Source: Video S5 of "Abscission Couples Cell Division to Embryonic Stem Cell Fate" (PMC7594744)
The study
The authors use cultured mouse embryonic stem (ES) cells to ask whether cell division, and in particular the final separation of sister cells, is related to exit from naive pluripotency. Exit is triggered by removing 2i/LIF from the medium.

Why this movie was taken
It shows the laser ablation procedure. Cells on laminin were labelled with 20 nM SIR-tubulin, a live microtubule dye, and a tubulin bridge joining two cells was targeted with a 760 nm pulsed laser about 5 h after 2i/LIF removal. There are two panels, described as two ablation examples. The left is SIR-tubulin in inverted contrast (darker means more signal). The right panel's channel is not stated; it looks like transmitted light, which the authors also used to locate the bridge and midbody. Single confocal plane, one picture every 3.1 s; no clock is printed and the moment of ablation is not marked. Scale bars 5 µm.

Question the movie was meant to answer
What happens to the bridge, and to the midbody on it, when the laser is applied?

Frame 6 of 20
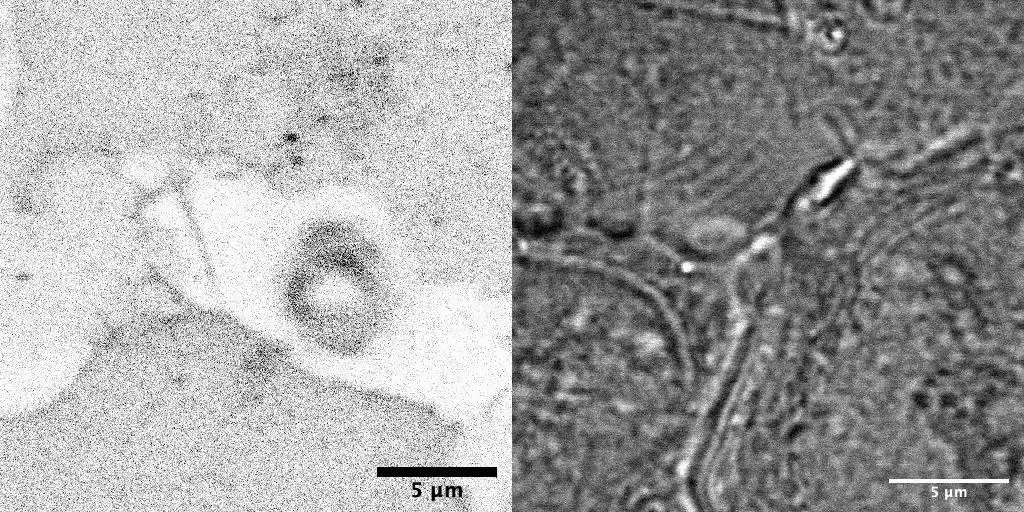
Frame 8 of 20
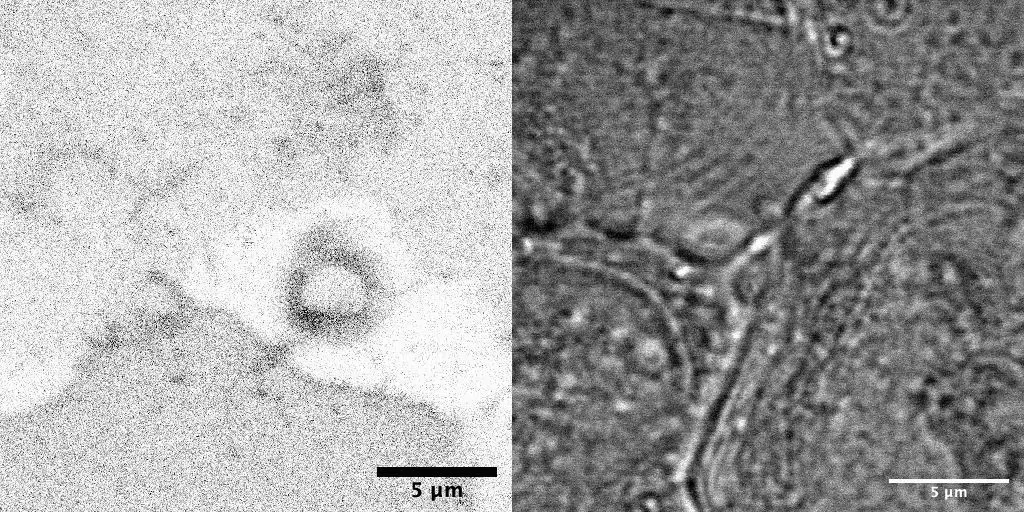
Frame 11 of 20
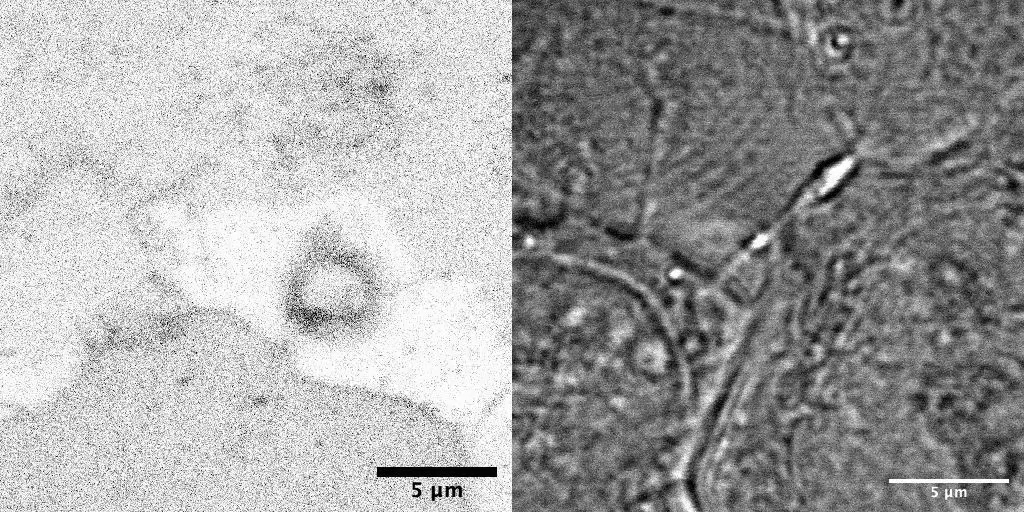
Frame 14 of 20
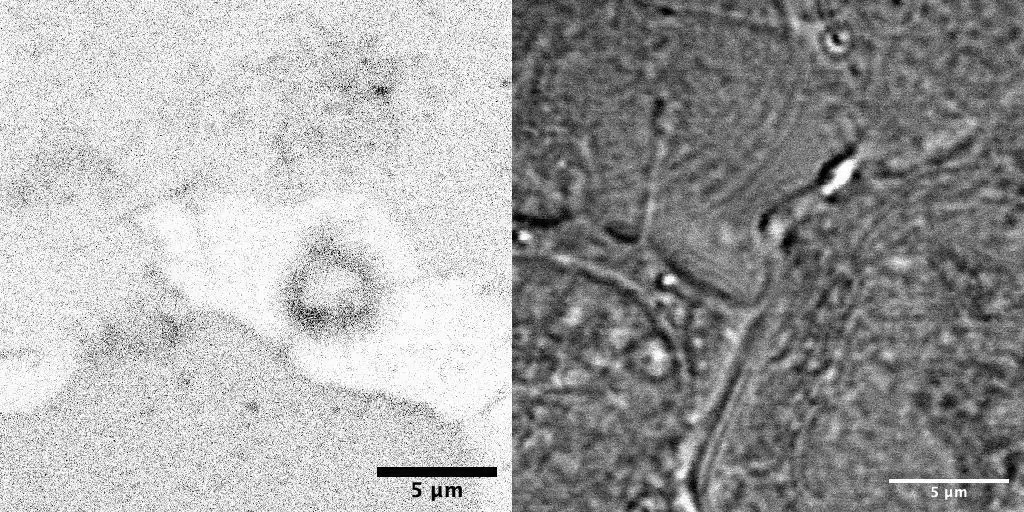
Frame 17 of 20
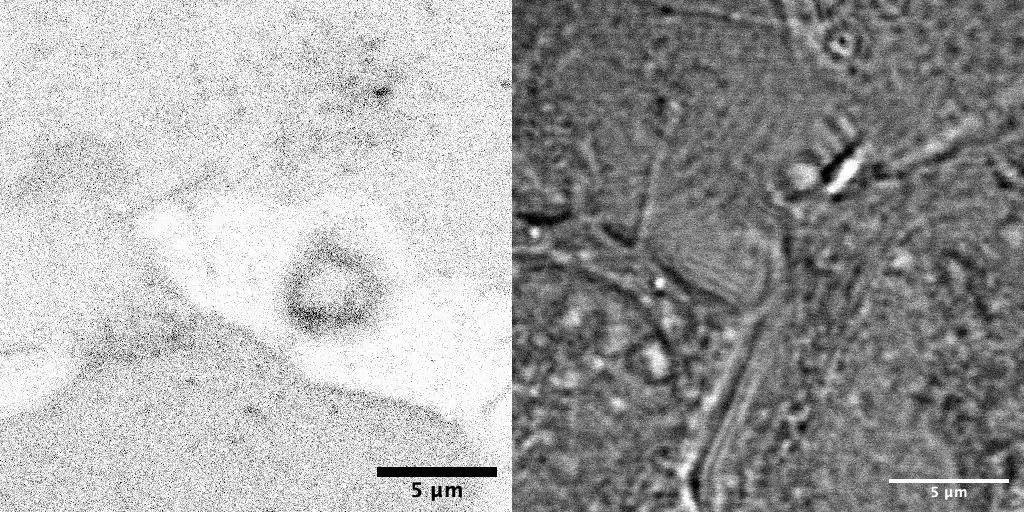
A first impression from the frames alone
A smooth lobe grows from the margin in the injury frame and fills the pocket before the thread fails. Seen: a lens-shaped smooth bulge appears at the margin in frame 6, enlarges through frames 7 to 13 and becomes a rounded lobe, poor in visible granules, by frame 14. The neighbouring pocket is lost as the lobe reaches the junction, and the thread kinks in the same frame. Established: injured cortex often blebs, and blebs start without organelles. Inference: wound-induced blebbing or spreading may have pushed or peeled the thread's anchorage, so a cell response rather than the laser alone may have completed the separation.

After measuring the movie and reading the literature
The growing lobe is a widening empty gap
In the one filmed example, the smooth lobe that seems to grow after the laser cut is very probably not a swelling of a damaged cell but the cell-free space beside the bridge, which widens as the neighbouring cell edges draw back.

The decisive test, a membrane marker with a z-stack, cannot be run here, and there is one event. Within those limits, the first reader's shape change is real but its identity is very probably not what was proposed.

The reader saw a smooth lobe bulge from the margin in the injury frame, fill a pocket and perhaps push the damaged thread off its anchor: a wound bleb. Frame 6 is indeed the injury, the only abrupt change in the panel, and a smooth pale patch enlarges from then until the thread kinks at frame 14. But a thinner pale band already lies above the margin in frames 1-5. What moves is the edge of the lower-left cell: it steps 0.33 um at the cut and draws back another 1.5 um over 43 s, taking a bright dot with it, while a neighbouring stretch of margin stays still until the last few frames. The edge was already creeping, about 0.2 um, before the cut.

The strongest evidence is in the supplement. Fig. S6A shows this very field in both channels, bolt at 3.1 s, first cut image at 6.2 s. In SIR-tubulin the smooth upper area is already white before the pulse, with a white strip below the bridge. After the cut white lies on both sides of a faint thread, the gray edges withdraw, and by 37-47 s the white space has the lobe's outline. So the pocket is not filled by a cell; two parts of a gap merge. This was read by eye. The texture and fluctuation test fits but is weak, because quiet cytoplasm and nuclei overlap with the gap. I infer that the lens is edge diffraction; a thin tubulin-poor sheet is not formally excluded.

The reader's larger idea, that a cell response completed the separation, is untested. The thread goes 25-28 s after the cut with no sign of a second pulse. Yet the knot-to-midbody segment holds at 3.9-4.1 um until frame 13 and then recoils, so stretching of that segment is not seen. Pulling at the lower anchor, or delayed failure of a damaged thread, both remain possible.

The paper pictures this without comment. Recoil after laser severing of a bridge is established in HeLa cells, as reviewed in PMC9730121. No other movie opened shows the seconds after a cut. I rate this as a misreading of empty space with an ordinary cause.

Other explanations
Wound-induced bleb of an upper cell: for, smooth, granule-poor, rounded, enlarges from the injury frame. Against: the patch predates the pulse, is continuous with a pre-existing white area in S6A, and has no boundary with it late on. About 4%; the decisive test, a membrane marker, cannot be run.
Lamellipodial spreading into the gap: for, a thin sheet can lack granules and microtubules. Against: edges move away from the smooth area; no leading edge is seen crossing it. About 3%.
Focus change or stage drift: against, the control margin and lower-right field hold (shifts below 2.1 px). About 1%.
Second pulse at frame 14: concerns only the rupture; no frame-wide jump, and S6A marks one bolt, though no laser log is available.

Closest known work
PMC9730121 (opened, passages) is nearest: it reviews Lafaurie-Janvore 2013, where laser severing of HeLa bridges gave retraction/recoil and nN pulling forces. Same mechanics; differs in cell type and in measuring the bridge, not the gap. PMC7594744 (source, opened): pictures this event in Fig. S6A without comment. PMC5823655 (opened, passages): fibroblast bridges pulled until they rupture, over hours and without a laser. PMC3989058 (not opened, search opening only): bleb expansion is pressure driven. Left as new: only the 25-28 s delay to loss of the thread in one ES-cell example.

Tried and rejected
Whole-panel registration: small drift; some sub-regions were dominated by moving objects. Fluctuation and texture as a cell/no-cell test: supporting only. Kymographs A and D and the vertical margin script after frame 13 jump between edges; only line B, control C and the dot are used. Thread stretch test: no lengthening found; the same measure does detect the recoil in frames 14-16; positions after frame 13 may mix the knot and the forming ball. S6A could not be measured in pixels because the figure files are not in the sandbox, so it was read by eye. Four bridge/bleb/ablation searches and one nanosurgery search found no closer case.

